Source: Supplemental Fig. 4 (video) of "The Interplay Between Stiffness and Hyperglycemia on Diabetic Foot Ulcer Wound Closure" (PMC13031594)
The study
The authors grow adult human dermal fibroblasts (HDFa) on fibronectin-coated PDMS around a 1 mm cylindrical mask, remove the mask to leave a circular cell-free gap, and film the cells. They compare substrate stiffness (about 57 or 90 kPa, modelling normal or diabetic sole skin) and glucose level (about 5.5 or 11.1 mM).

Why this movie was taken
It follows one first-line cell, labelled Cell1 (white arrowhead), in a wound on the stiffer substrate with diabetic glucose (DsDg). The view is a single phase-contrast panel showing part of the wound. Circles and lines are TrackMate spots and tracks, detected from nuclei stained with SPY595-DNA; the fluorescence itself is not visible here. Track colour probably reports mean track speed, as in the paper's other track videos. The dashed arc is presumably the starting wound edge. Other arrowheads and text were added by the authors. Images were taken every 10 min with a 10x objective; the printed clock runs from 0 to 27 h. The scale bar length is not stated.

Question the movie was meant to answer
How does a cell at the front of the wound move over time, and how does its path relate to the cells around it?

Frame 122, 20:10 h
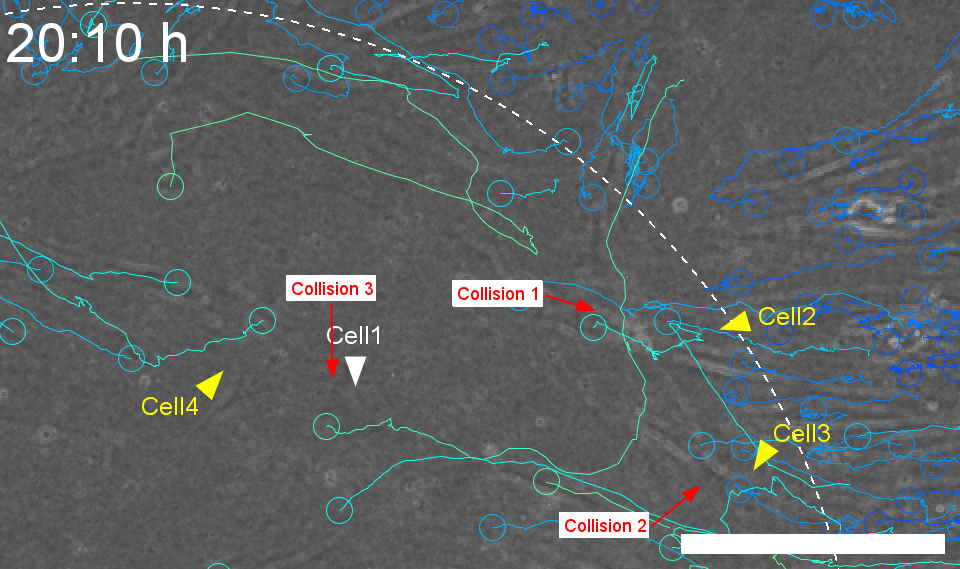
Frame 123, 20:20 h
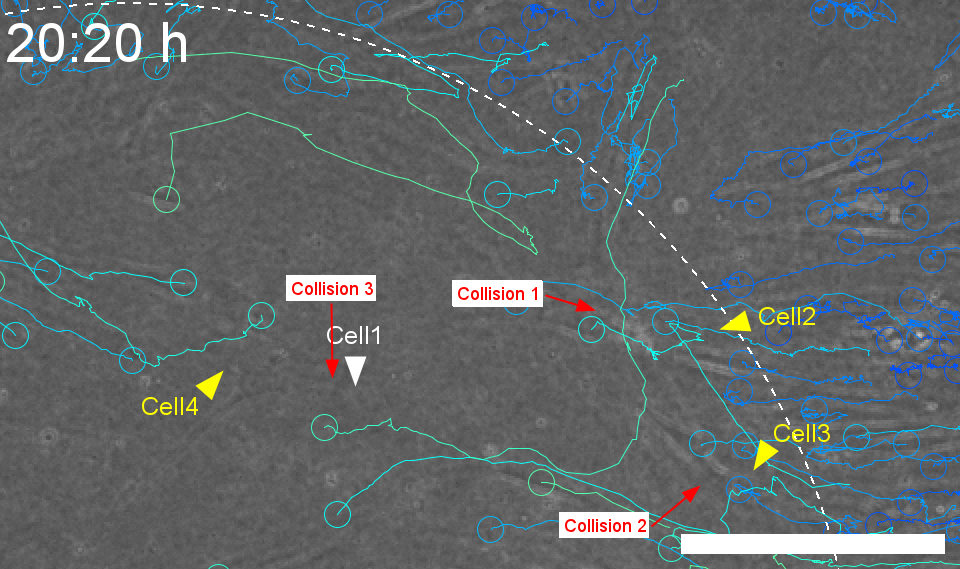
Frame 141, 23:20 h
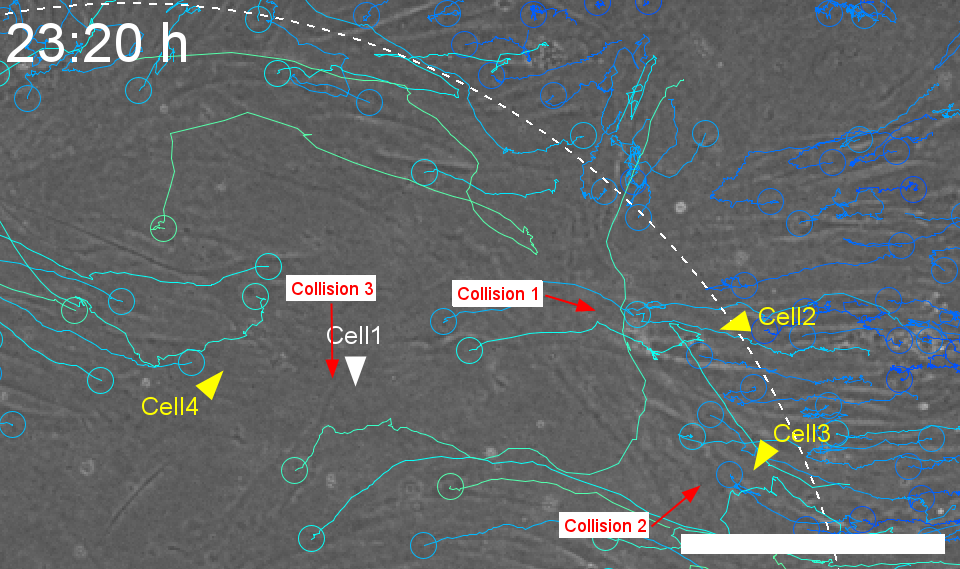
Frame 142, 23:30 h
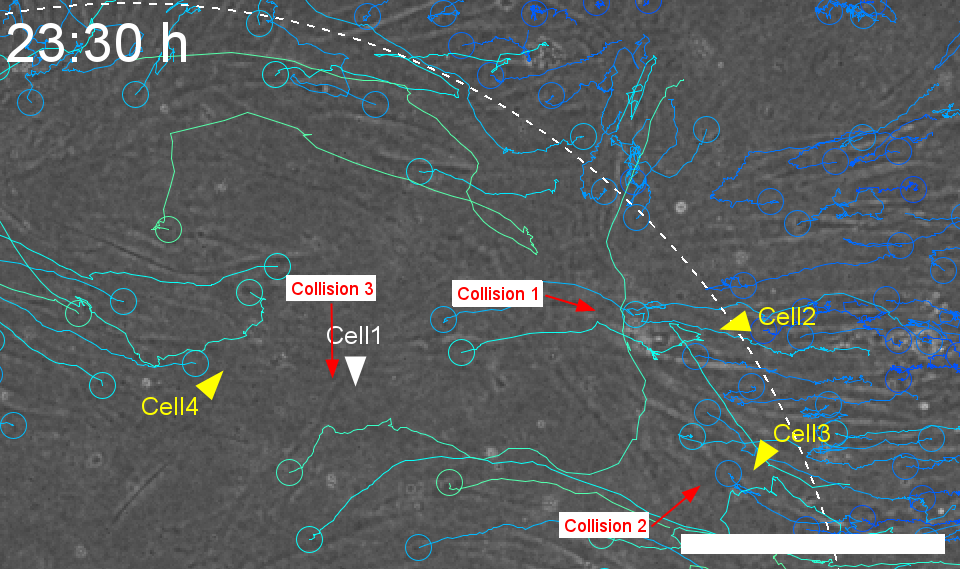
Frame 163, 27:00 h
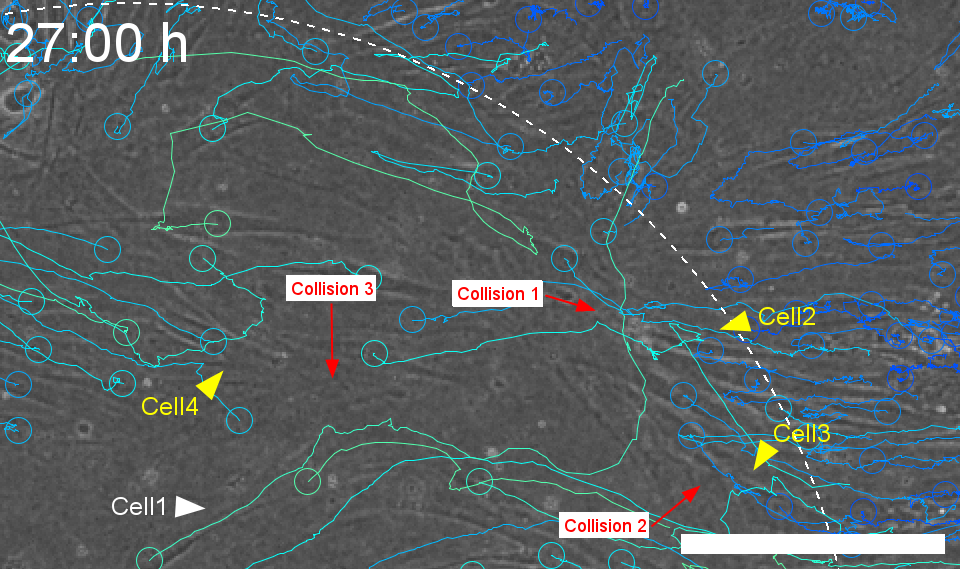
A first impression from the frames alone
Successive fibroblasts reuse Cell1's route, and a later one also takes its bend. Seen: Cell3 enters nearly along Cell1's path. Hours later the daughter fibroblast, on its own course, turns sharply sideways at about 23:30-24:40 toward Cell1's old track. It then runs beside that track and by 27:00 has curved in the same direction in which Cell1 bent at about 20:20-23:20. Another nucleus ends near the point where the daughter turned. Cell1 is by then far ahead, so direct contact is less likely for the late bend. Inference: the cells may read a lasting cue such as deposited fibronectin, retraction fibres or pulled substrate, giving a path memory of hours. Against a simple trail, Cell3 diverged from Cell1. Shared open space, neighbours or a substrate feature could also bend both paths.

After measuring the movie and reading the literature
Later fibroblasts share a bend; trail-following not supported
Three skin cells entering one wound gap take nearby routes and bend the same way, but the second cell bent about two hours before the first and to one side of its path, so alignment among neighbouring long cells is a likelier reason than a lasting trail, although neither cause was tested directly.

What was not tested comes first. No leader was removed and no deposit or cell outline was labelled, so neither trail-following nor alignment is proved as the cause. The case is three nuclei in one wound.

The shared routes are real. Cell3's nucleus ran 3-12 µm from Cell1's path about three hours later. The leading daughter of a dividing cell travelled alongside, stalled near 23 h, stepped sideways across Cell3's old path, and then ran 11-13 µm from Cell1's. There was no image shift or common jump at that time. Its final lower-left bend occupies only the last 50 minutes and failed my sustained-heading rule, so "takes its bend" is a weak part of the observation.

The order of events speaks against a simple trail. The first reader said Cell3 diverged from Cell1. Cell3 in fact made the same bend first, by 1.5-2 h at every smoothing tried, and 24-45 µm to the side. Cell1's bend cannot be Cell3's template. Phase images show a long curved process already reaching from near Cell1's nucleus to the lower left, and Cell3's own process pointing the same way. Assigning these faint outlines to nuclei is my reading.

Two population tests used the four full-wound movies. Path reuse at 3-12 h was above a sideways-shifted null in 0 of 4 (0.098, 0.108, 0.069, 0.053 against 0.120, 0.139, 0.098, 0.119). Artificial followers were detected at 20%, weakly in one movie, and only weakly in two at 10%. Simultaneous neighbours 20-60 µm apart moved along similar axes in 4 of 4 (0.37-0.59 against -0.06 to 0.13 in rotated controls). That shows local co-alignment, which contact, common geometry or both could give.

Some measurements do not favour my reading. Texture direction at the bends was too incoherent to decide. Long-lag heading agreement was slightly above its null in three movies, about 1 SD or less, and below it in the fourth; an earlier version looked stronger in two movies. The daughter's sideways step has no visible partner.

The paper reports Cell1's turns as collision guidance, and its figures contain no comparison between tracks. Fibroblast tracks that guide cancer cells (PMC10431708) and epithelial footprints (PMC8257581) are published, so a trail would extend a known idea. What is new here is small: an unreported order of bends in one wound. Ordinary alignment in shared space is the likeliest explanation (about 0.65).

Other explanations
1. Lasting trail (fibronectin, retraction fibres, membranous tracks), about 0.13. For: 2 of 2 later cells near the old path; known biology; long-lag heading agreement within 20 µm is slightly above the null in 3 of 4 movies (0.26/0.19, 0.36/0.29, 0.53/0.44), each about 1 SD or less, and clearly below in the other (0.38/0.53). In an earlier run two movies looked higher at 10-20 µm (0.56/0.39, 0.68/0.37), which was not maintained with per-pair averaging. Against: order of bends; no excess reuse in 4 of 4; gap already fibronectin-coated.
2. Fixed substrate feature or free space alone, about 0.17. For: 3 of 3 bends lie within about 100 px. Against: they are at different points and no feature is visible beforehand; weak evidence.
3. Collision with Cell4, the authors' cause for Cell1's last turn: fits Cell1, not shown for Cell3 or the daughter. This counts as one form of the best explanation for Cell1 only.
4. Tracking, drift or focus artefact, about 0.05. Drift and a common jump are excluded; a TrackMate swap at the daughter's step is not, since the nuclear signal is not shown.

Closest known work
PMC13031594 (source, opened): same movie, Cell1's turns as collision guidance; does not compare later cells.
PMC10431708 (passages opened): nearest for the trail reading. Cancer-associated fibroblasts leave adhesive tracks stable for days that cancer cells follow. Differs: different reader cells, tracks imaged and removed.
PMC8257581 (passages opened): epithelial cells on micropatterns leave fibronectin/laminin footprints that guide later paths. Differs: isolated epithelial cells.
PMC10198726 (abstract only): leader neural crest cells remodel fibronectin for followers.
Park et al. on collision guidance is cited by the source; not found in my searches.
Left as new: only the unreported description that Cell3 bent before Cell1 and that a daughter took a similar route, in one wound.

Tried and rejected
Automatic linking swapped cells near dust and the scale bar; replaced by seeded tracks, whose Cell1 points from about frame 158 contain a final swap and were not used. A first reuse test excluded fragment pairs within 40 µm, which could deplete close pairs; repeated with four settings including none, same result. Reuse below the null (clearest DsNg, 0.053/0.119) may reflect side-by-side packing or fragmented tracking; not claimed. Texture orientation undecided. Drift and common jump not found. Long-lag heading agreement: no consistent excess.

